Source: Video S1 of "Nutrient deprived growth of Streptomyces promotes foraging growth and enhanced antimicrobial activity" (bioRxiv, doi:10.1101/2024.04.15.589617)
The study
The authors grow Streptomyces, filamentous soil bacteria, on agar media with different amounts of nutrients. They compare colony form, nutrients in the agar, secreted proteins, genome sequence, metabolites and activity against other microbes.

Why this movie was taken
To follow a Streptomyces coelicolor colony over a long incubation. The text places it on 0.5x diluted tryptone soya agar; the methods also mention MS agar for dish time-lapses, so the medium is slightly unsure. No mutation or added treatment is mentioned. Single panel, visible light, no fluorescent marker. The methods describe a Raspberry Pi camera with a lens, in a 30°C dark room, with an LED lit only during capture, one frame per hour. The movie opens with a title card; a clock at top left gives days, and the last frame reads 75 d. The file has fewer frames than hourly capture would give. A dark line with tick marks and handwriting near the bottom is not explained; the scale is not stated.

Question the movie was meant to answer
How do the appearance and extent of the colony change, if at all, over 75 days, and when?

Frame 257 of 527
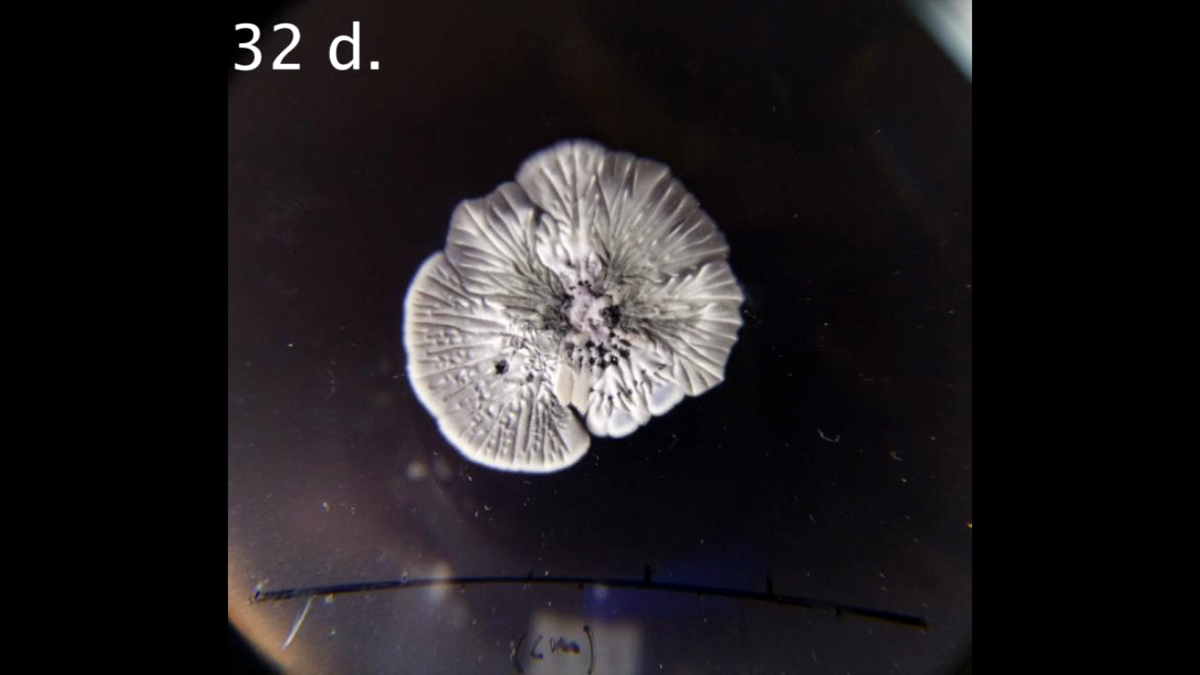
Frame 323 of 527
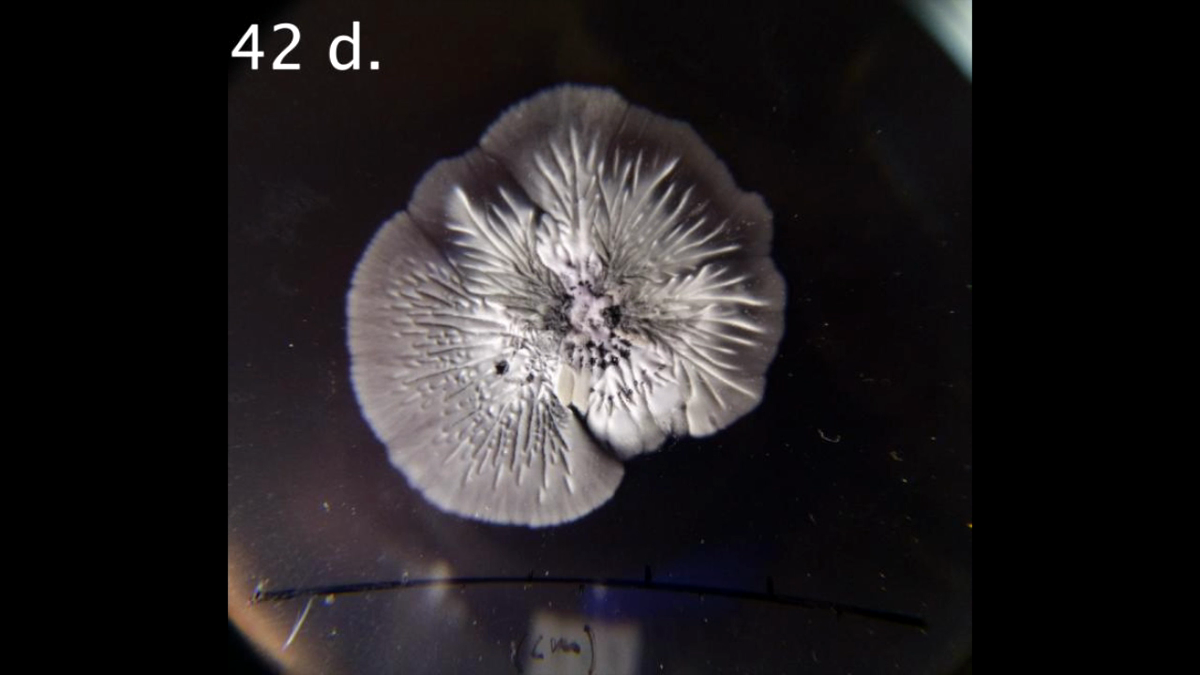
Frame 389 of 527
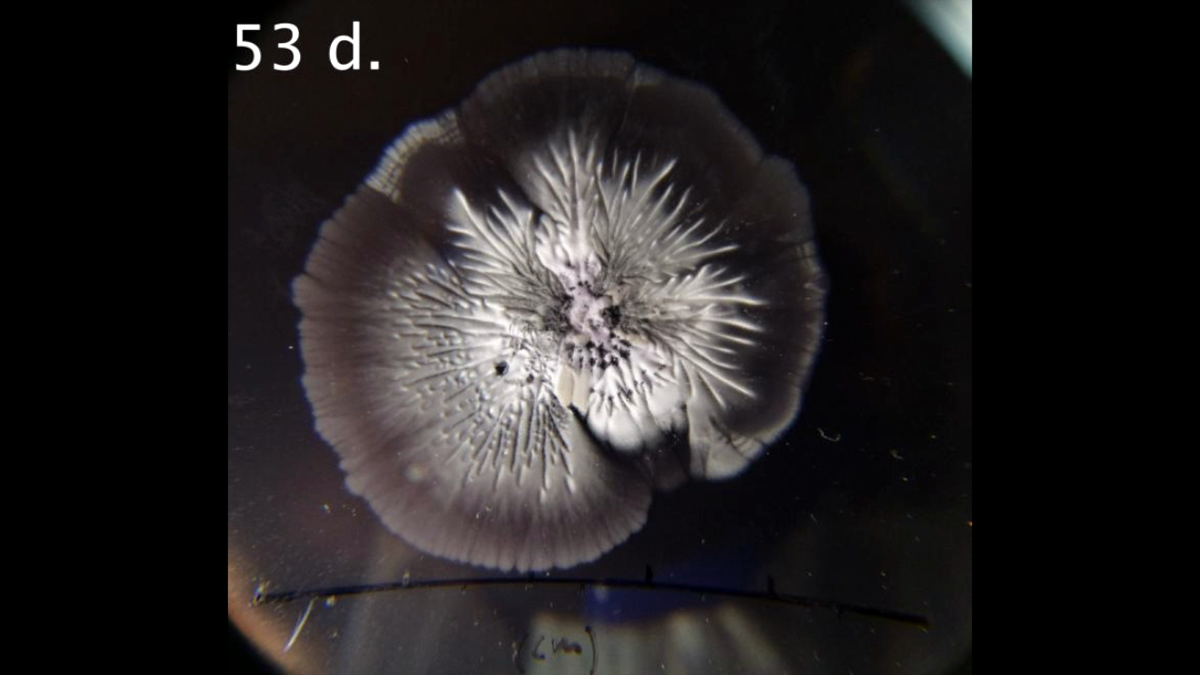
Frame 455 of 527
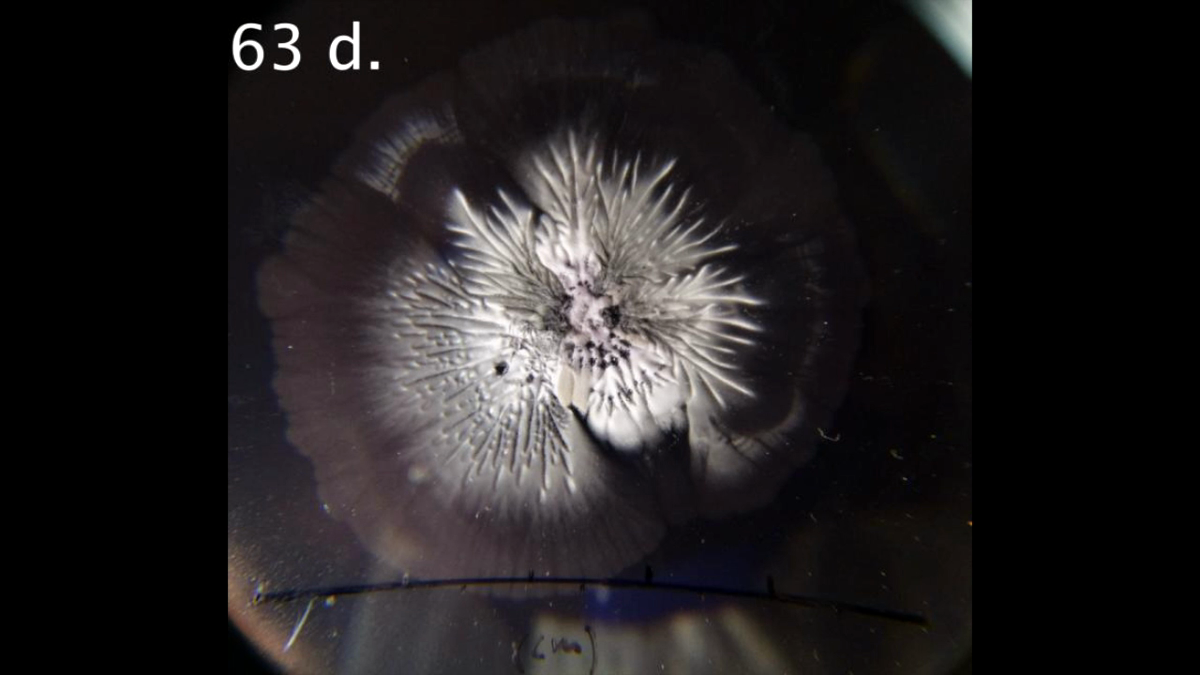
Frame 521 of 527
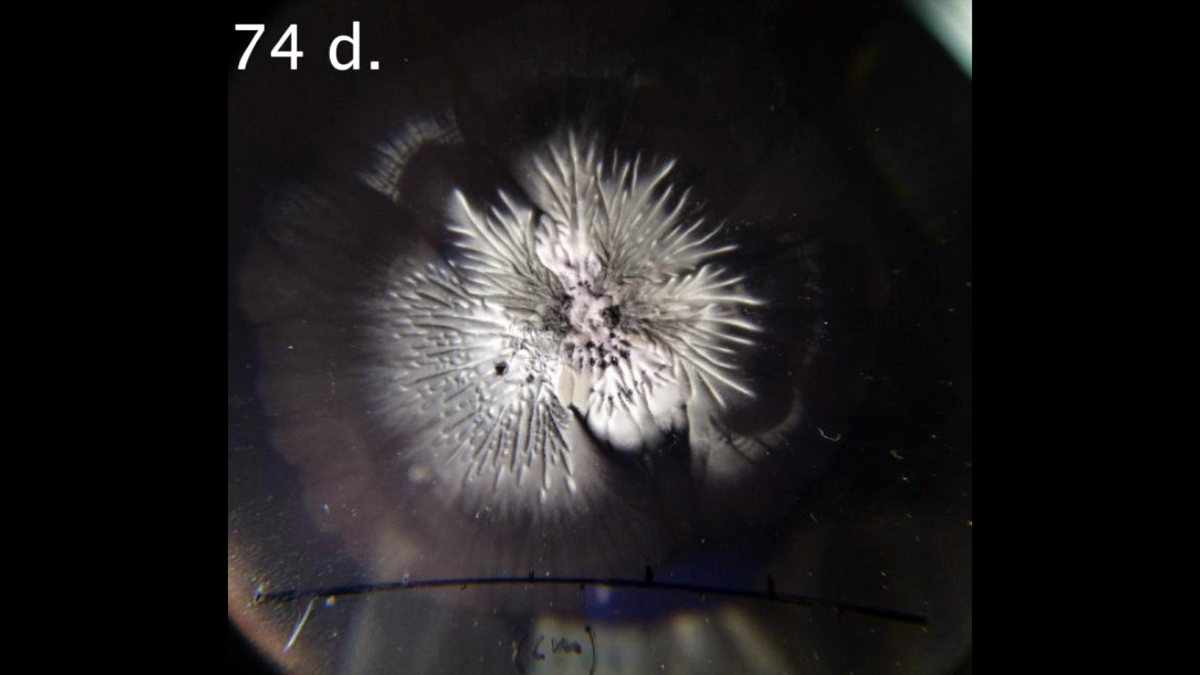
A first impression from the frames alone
Slow sectors catch up once they switch to thin growth. Frames: the white lobes lag and leave a notch for weeks. From about 41-44 d a thin, dark fringe emerges from their edge, fills the notch and, by the notes, advances at 0.3-0.45 mm per day, up to twice the lobes' earlier pace and at least equal to the neighbours. Inference: the earlier lag was not a fixed defect in tip extension and may be the cost of building dense, aerial, secreting mycelium. Alternatively, the fringe is a faster variant or neighbouring hyphae growing around the notch.

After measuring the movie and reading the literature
Slow colony lobe speeds up when growth thins
In one ageing Streptomyces colony, its slowest-spreading lobe began advancing about as fast as its neighbours when its edge switched to thin, see-through growth, but it hardly made up the distance it had lost.

The cause of this event cannot be tested from pixels: that needs isolates of lobe and fringe, sequenced and grown on rich and depleted agar. What follows concerns one lobe of one colony.

The first reader saw white lobes at the lower right of a Streptomyces coelicolor colony lag for weeks, then send out a thin fringe that seemed to catch up.

The change of pace is real. In the lobe the edge advanced about 0.2 mm per day until day 41, against 0.35 in the adjacent eastern sectors. Between days 41.4 and 44.6 all 8 of 8 directions bent upward, gaining 1.4-2.3 fold. Afterwards the lobe's median matched the eastern sectors in every window, including their late slowing. Measured around the whole edge, 12 of 120 directions accelerated by more than a quarter, all side by side at the lobe; 0 of 98 elsewhere did. The edge thinned at about the same time, but which came first is not resolved.

'Catch up' is wrong for distance. The lobe was 3.7 mm behind the eastern sectors at day 42, 3.7 at day 58 and 3.4 at day 71.

The fringe appears as about four small bumps on the lobe's own edge; one of the four widens and two are pinched off. Sharp borders separate it from the flanks. On the eastern margin, though, the bend passes from one direction to the next, as when a neighbour takes territory sideways. That part is not a switch.

Was the lag the cost of dense growth? Not as a rule. Neighbours that thinned did not speed up. Feeding movies disagree: after glucose the front slowed on 5 of 7 directions, after tryptone, which also made dense dark growth, on 0 of 6. A narrower reading fits slightly best: this lineage spreads poorly while nutrients last and normally once it forages. A faster variant escaping the lobe is nearly as likely. The discrete starting points favour it, as do four of eight directions briefly outrunning every eastern one, although those lie near sector borders. The near-simultaneous bend and ordinary median speed speak against it.

The preprint reports the thinning switch, dates it to about day 50, and reports sectors; sequenced sectors came from another medium. Figures 1, 2, S1 and S3 show no sector speeds. Late focal outgrowth is known in ageing Bacillus colonies, and low glucose triggers much faster spreading in S. venezuelae. What is left as new is one lobe losing its speed deficit at the switch.

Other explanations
1. Faster variant or reversion escaping from the slow lobe (40%). For: about 4 discrete foci, 1 of which takes over; 4 of 8 rays briefly faster than E. Against: all 8 rays kink within 3.2 d; median speed does not exceed E. The paper's sequenced FAM sectors carried point mutations without detected growth effect, but nothing says this plate was sequenced.
2. Neighbours growing into the notch (10% for the central fringe; likely for the margins). For: ordered kinks at 42-53 deg; SW overgrowth at 82-95 deg. Against: central foci lie on the lobe edge with sharp flanking borders.
3. Mixed lobe whose buried normal hyphae emerge: overlaps with 1, not excluded. The slow front never stops first.
4. Neighbours slow down to meet the lobe: true for W/N (0.45 to about 0.31), but the lobe also accelerates.
5. Detection or geometry (under 5%): normal speeds and both signs of shift correction give the same answer; 0 of 98 control rays.

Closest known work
Nearest is the source preprint (passages read): same thin-growth switch and sectors. Left as new: one slow lobe losing its speed deficit at the switch.
PMC6722413 (opened, passages): ageing Bacillus subtilis colonies produce focal microcolonies of mutants that keep dividing. Same: late focal outgrowth. Differs: organism, arrayed over the mother colony, mutations shown.
PMC5207766 (opened, passages): S. venezuelae exploration on glucose depletion, about 1.5 um/min (about 2 mm/d). Same: low glucose favours spreading. Differs: species, much faster; S. coelicolor did not explore.
PMC11923614 (opened, passages): costly deletion mutants accumulate in S. coelicolor colonies, more in the centre. A possible source of slow lobes; no switch or front speeds.
PMC12891005 (opened, passages): density-speed trade-off in mycorrhizal fungi, across strains and hosts rather than within one lineage.
PMC12919227 (opened, passages): fronts slow with depletion; fits the shared late slowing, not the speed-up.
PMC9046218 (not opened, abstract): antibiotic-hyperproducing deletion mutants with reduced fitness.

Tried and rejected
Wrong centre in a check discarded. Trackers in checks failed and are not used; arrival map misses the faint fringe. Rejected: thin growth is generally faster (0 of 98 control rays over 1.25x). In the two-slope fits 2 of 15 rays outside did rise modestly: 230 deg (0.33 to 0.40, beside the NW notch) and 320 deg (0.33 to 0.44, kink at frame 355, next to the camera shift); neither passes the 1.25x window test. Also rejected: catch-up in distance, and that all notch filling comes from the lobe. In S3 and S4, the 270 deg ray failed to track in each and was left out.

